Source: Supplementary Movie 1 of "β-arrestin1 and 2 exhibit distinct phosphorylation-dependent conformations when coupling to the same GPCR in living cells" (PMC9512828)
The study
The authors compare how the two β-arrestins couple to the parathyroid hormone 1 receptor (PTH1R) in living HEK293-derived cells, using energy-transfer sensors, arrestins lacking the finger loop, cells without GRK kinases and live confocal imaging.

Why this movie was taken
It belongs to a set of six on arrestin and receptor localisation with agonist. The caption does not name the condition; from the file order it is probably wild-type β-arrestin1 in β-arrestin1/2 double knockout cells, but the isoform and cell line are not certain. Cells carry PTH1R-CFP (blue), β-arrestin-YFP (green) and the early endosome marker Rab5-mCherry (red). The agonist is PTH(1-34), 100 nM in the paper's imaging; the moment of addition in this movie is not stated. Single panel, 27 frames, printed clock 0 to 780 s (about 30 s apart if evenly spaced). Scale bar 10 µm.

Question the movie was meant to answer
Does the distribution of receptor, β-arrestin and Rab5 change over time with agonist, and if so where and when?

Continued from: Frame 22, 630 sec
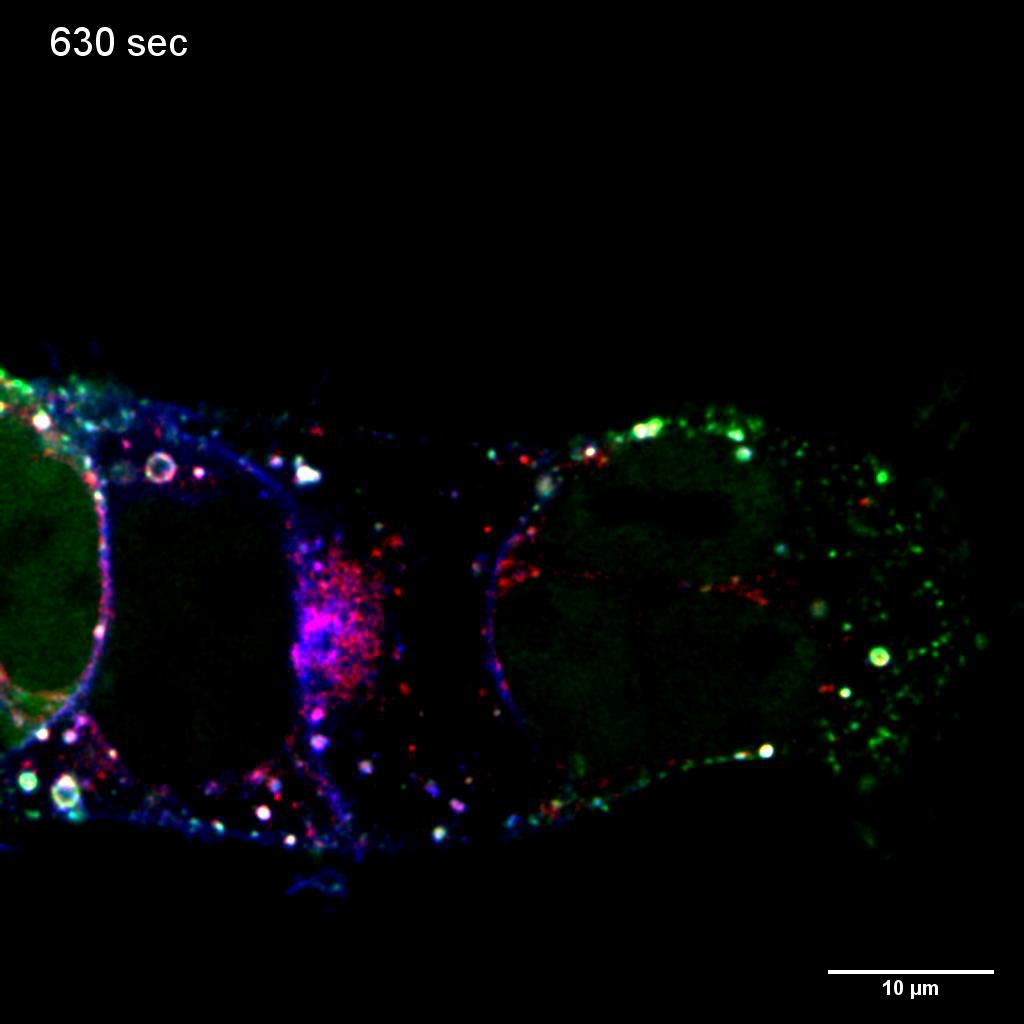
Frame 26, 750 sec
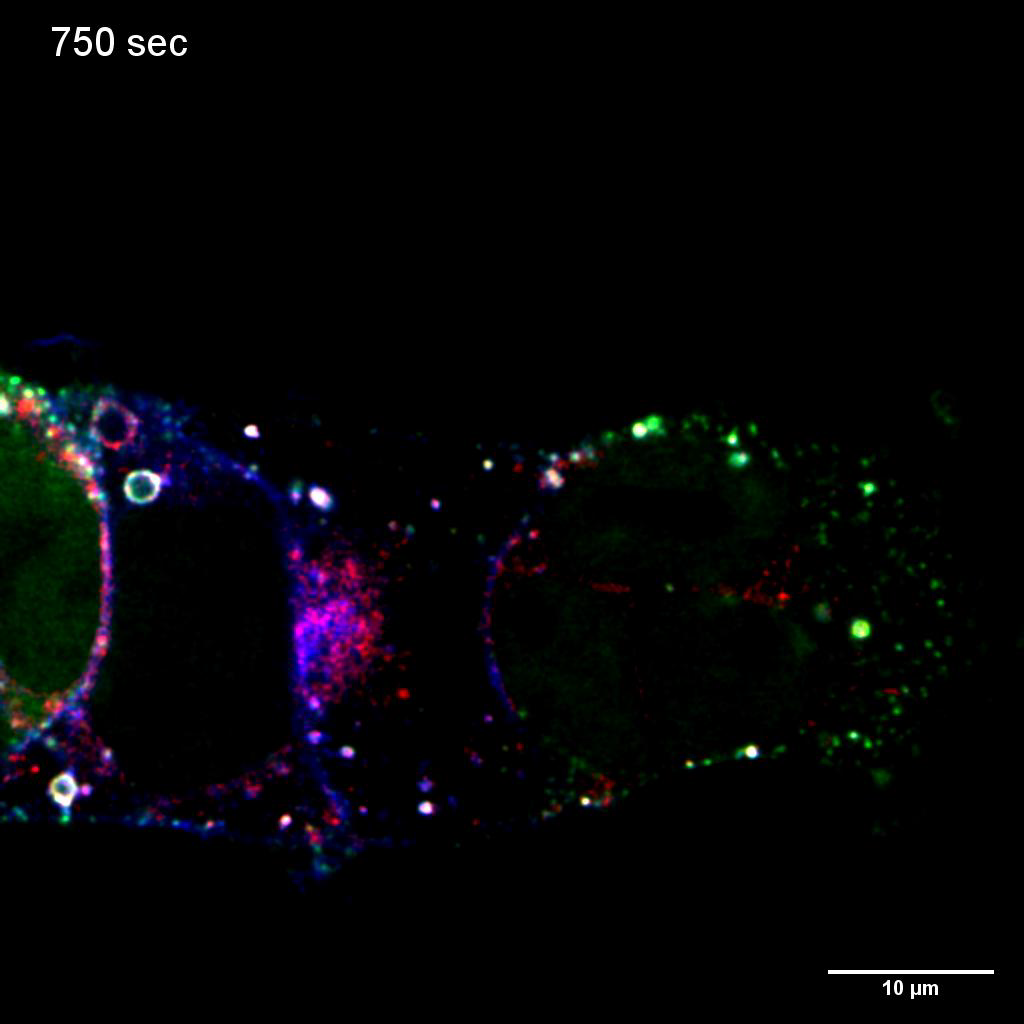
The left neighbour is still enlarging its receptor–arrestin endosomes, probably by fusion between mature endosomes. Its faded upper ring reappears beside the second ring at 660 s, supporting the earlier focus explanation, and only one ring is in view at 690 s. At 720 s an oval about 2 µm long, with a curved line inside its outline, takes its place, and by 750 s a single round ring about 1.8 µm across remains, against 1.4 µm before, with roughly 60% more arrestin on its rim. The two endosomes have probably joined and pooled their membranes, although overlap in depth at 720 s cannot be excluded. The arrestin-rich body beside the lower ring disappears by 660 s.

Nearer the upper edge, the larger dark-lumened compartment loses about a third of its rim arrestin while keeping its receptor, then gains patchy Rab5 by 720 s and a clear Rab5 rim by 750 s. It may be a macropinosome maturing, though focus may contribute.

The middle cell's lobed endosome resolves into two touching bodies, then one oval. The end cell's largest arrestin body drifts about 2 µm inward, but most puncta there still lack Rab5. The contacts and receptor–Rab5 cluster remain arrestin-poor.

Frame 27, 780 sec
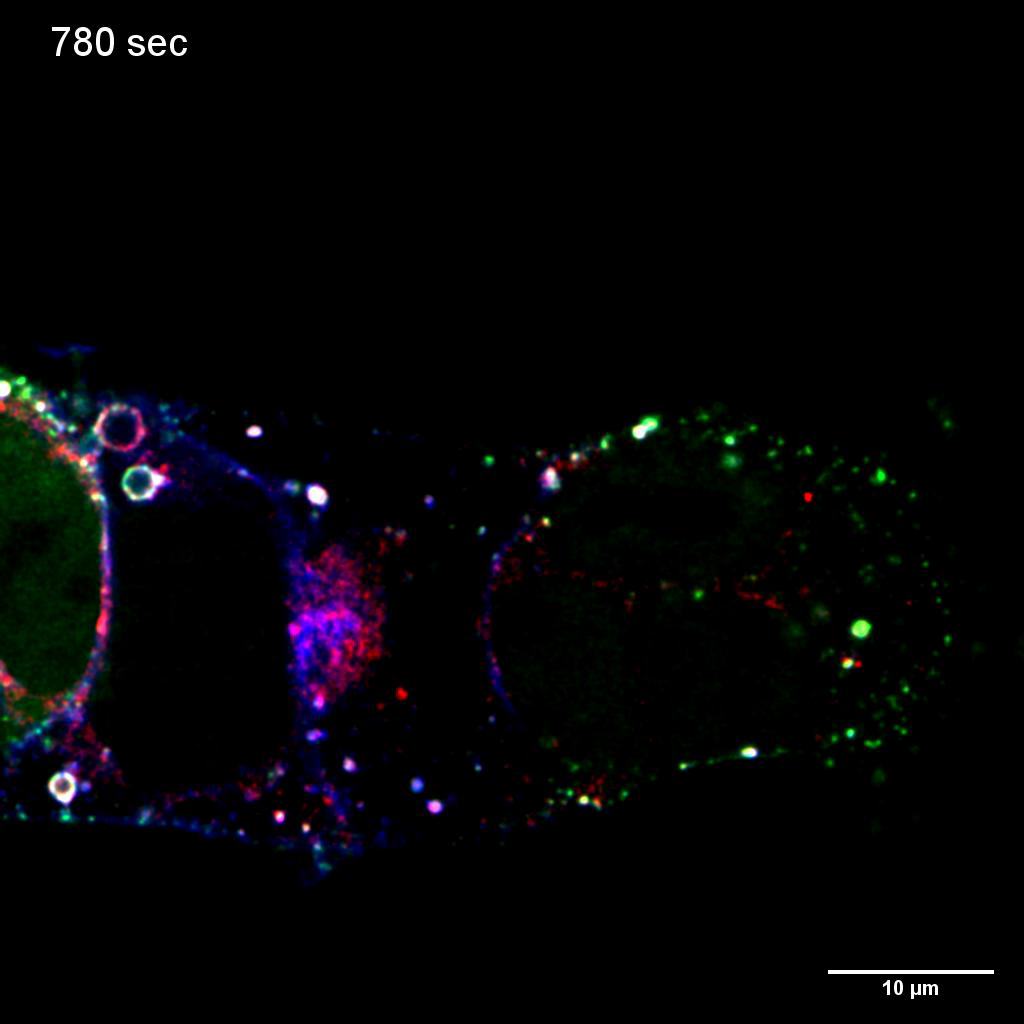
The left neighbour is still remodelling its early endosomes rather than clearing them. The large compartment near its upper edge stays round, and its Rab5 rim becomes brighter and more continuous, while its arrestin stays weak. This supports Rab5 acquisition more than a focal shift, but macropinocytic origin remains a guess. On the ring beside it, the small bump of 750 s becomes a bright triple-positive body with Rab5-rich material next to it, while the rest of the rim keeps about the same balance of markers. An endosome is more likely docking there than the ring sorting its Rab5 into a separate domain, though one frame cannot settle this.

The end cell's largest arrestin body has stopped moving, and a small spot with arrestin and Rab5 appears nearby. Most other puncta still lack Rab5.

Over 13 min, arrestin reached the surface within 30 s and Rab5 endosomes from about 120–150 s, first in the left neighbour and in all three responding cells by 180 s. On most large endosomes it remains with receptor, suggesting durable complexes. The arrestin-poor contacts and receptor–Rab5 cluster persist to the end, so redistribution was incomplete.

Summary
PTH(1-34)-activated PTH1R captures β-arrestin from a soluble pool, and the complexes then enter Rab5 early endosomes, as described for this ligand and receptor elsewhere (PMC9437850). GRK phosphorylation and clathrin-coated pits probably mediate these steps, but neither is labelled. At 0 s, receptor lined the plasma membrane and arrestin was diffuse. By 30 s arrestin formed puncta at free surfaces, and by 90 s most cytosolic arrestin had drained in three of the four cells. Triple-positive bodies appeared in the left neighbour by about 120–150 s and in the middle and end cells by 180 s. Free edges of the middle cell lost most arrestin between about 150 and 270 s. From 270–390 s endosomes with dark lumens carried all three markers on their rims; they enlarged or merged until 780 s, probably by fusion, although overexpressed Rab5 may contribute. Arrestin stayed with receptor on most large endosomes to the end, as expected for a class B receptor, although the ensemble signal does not exclude exchange of individual molecules. Responses differed: the left neighbour built large rings; in the end cell three large arrestin bodies gained Rab5 only after about 390 s, and most small puncta never did; the leftmost cell kept much of its cytosolic arrestin. Contacts and the receptor–Rab5 cluster stayed largely arrestin-poor.

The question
The movie answers it partly. Redistribution is clear: arrestin moves from cytosol to free plasma membrane between 0 and 30 s (stronger at 60–90 s), and arrestin, receptor and Rab5 share endosomes from about 120–150 s, most convincingly on rims from 390 s. Rab5 changes mainly by gathering on larger, triple-positive endosomes. Attribution to agonist is very probable from the timing, but the addition time is unstated and there is no vehicle control. In companion movies on the same clock, one shows arrestin at the surface with almost no triple-positive bodies and another shows almost no redistribution, so imaging alone does not create the pattern, though their conditions are not known here. Bleaching and focus limit readings of fading surface signal, and overlap in one plane does not prove one compartment. Isoform differences cannot be judged from this movie alone.

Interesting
First, cell contacts keep receptor but recruit little arrestin, even between cells whose free edges respond. Ligand may reach the clefts slowly, or contact receptors may be less competent. The pattern is fairly secure and the cause is not; fluorescent PTH and sparse, isolated cells would test it.

Second, arrestin drains from the end cell's nuclei after the cytosol and falls nearly to background, while the leftmost nucleus loses about 70% of its signal and the nuclei of a non-redistributing companion movie only about 25–40%. Bleaching alone therefore does not explain it, and nuclear arrestin may be a slow reserve. Confidence is moderate because the display clips dim signal. The compartment with the elongated dark bar is more likely a nucleus with a long nucleolus than a mitotic cell, since it holds no Rab5 endosomes and keeps arrestin behind a sharp boundary, but its higher arrestin level is unexplained. A DNA dye, nuclear photobleaching and export blockade would help.

Third, a large compartment in the left neighbour, outlined by receptor and arrestin with almost no Rab5 at 540 s, loses about half its arrestin by 690 s, keeps most of its receptor signal, and gains a Rab5 rim by 750–780 s, beside a ring that stays arrestin-rich. It may be a macropinosome or an endocytic compartment that sheds arrestin before acquiring Rab5. Confidence in the sequence is moderate, given possible focus change, and low for identity; fluorescent dextran uptake, macropinocytosis inhibitors and fast z-stacks could separate these.

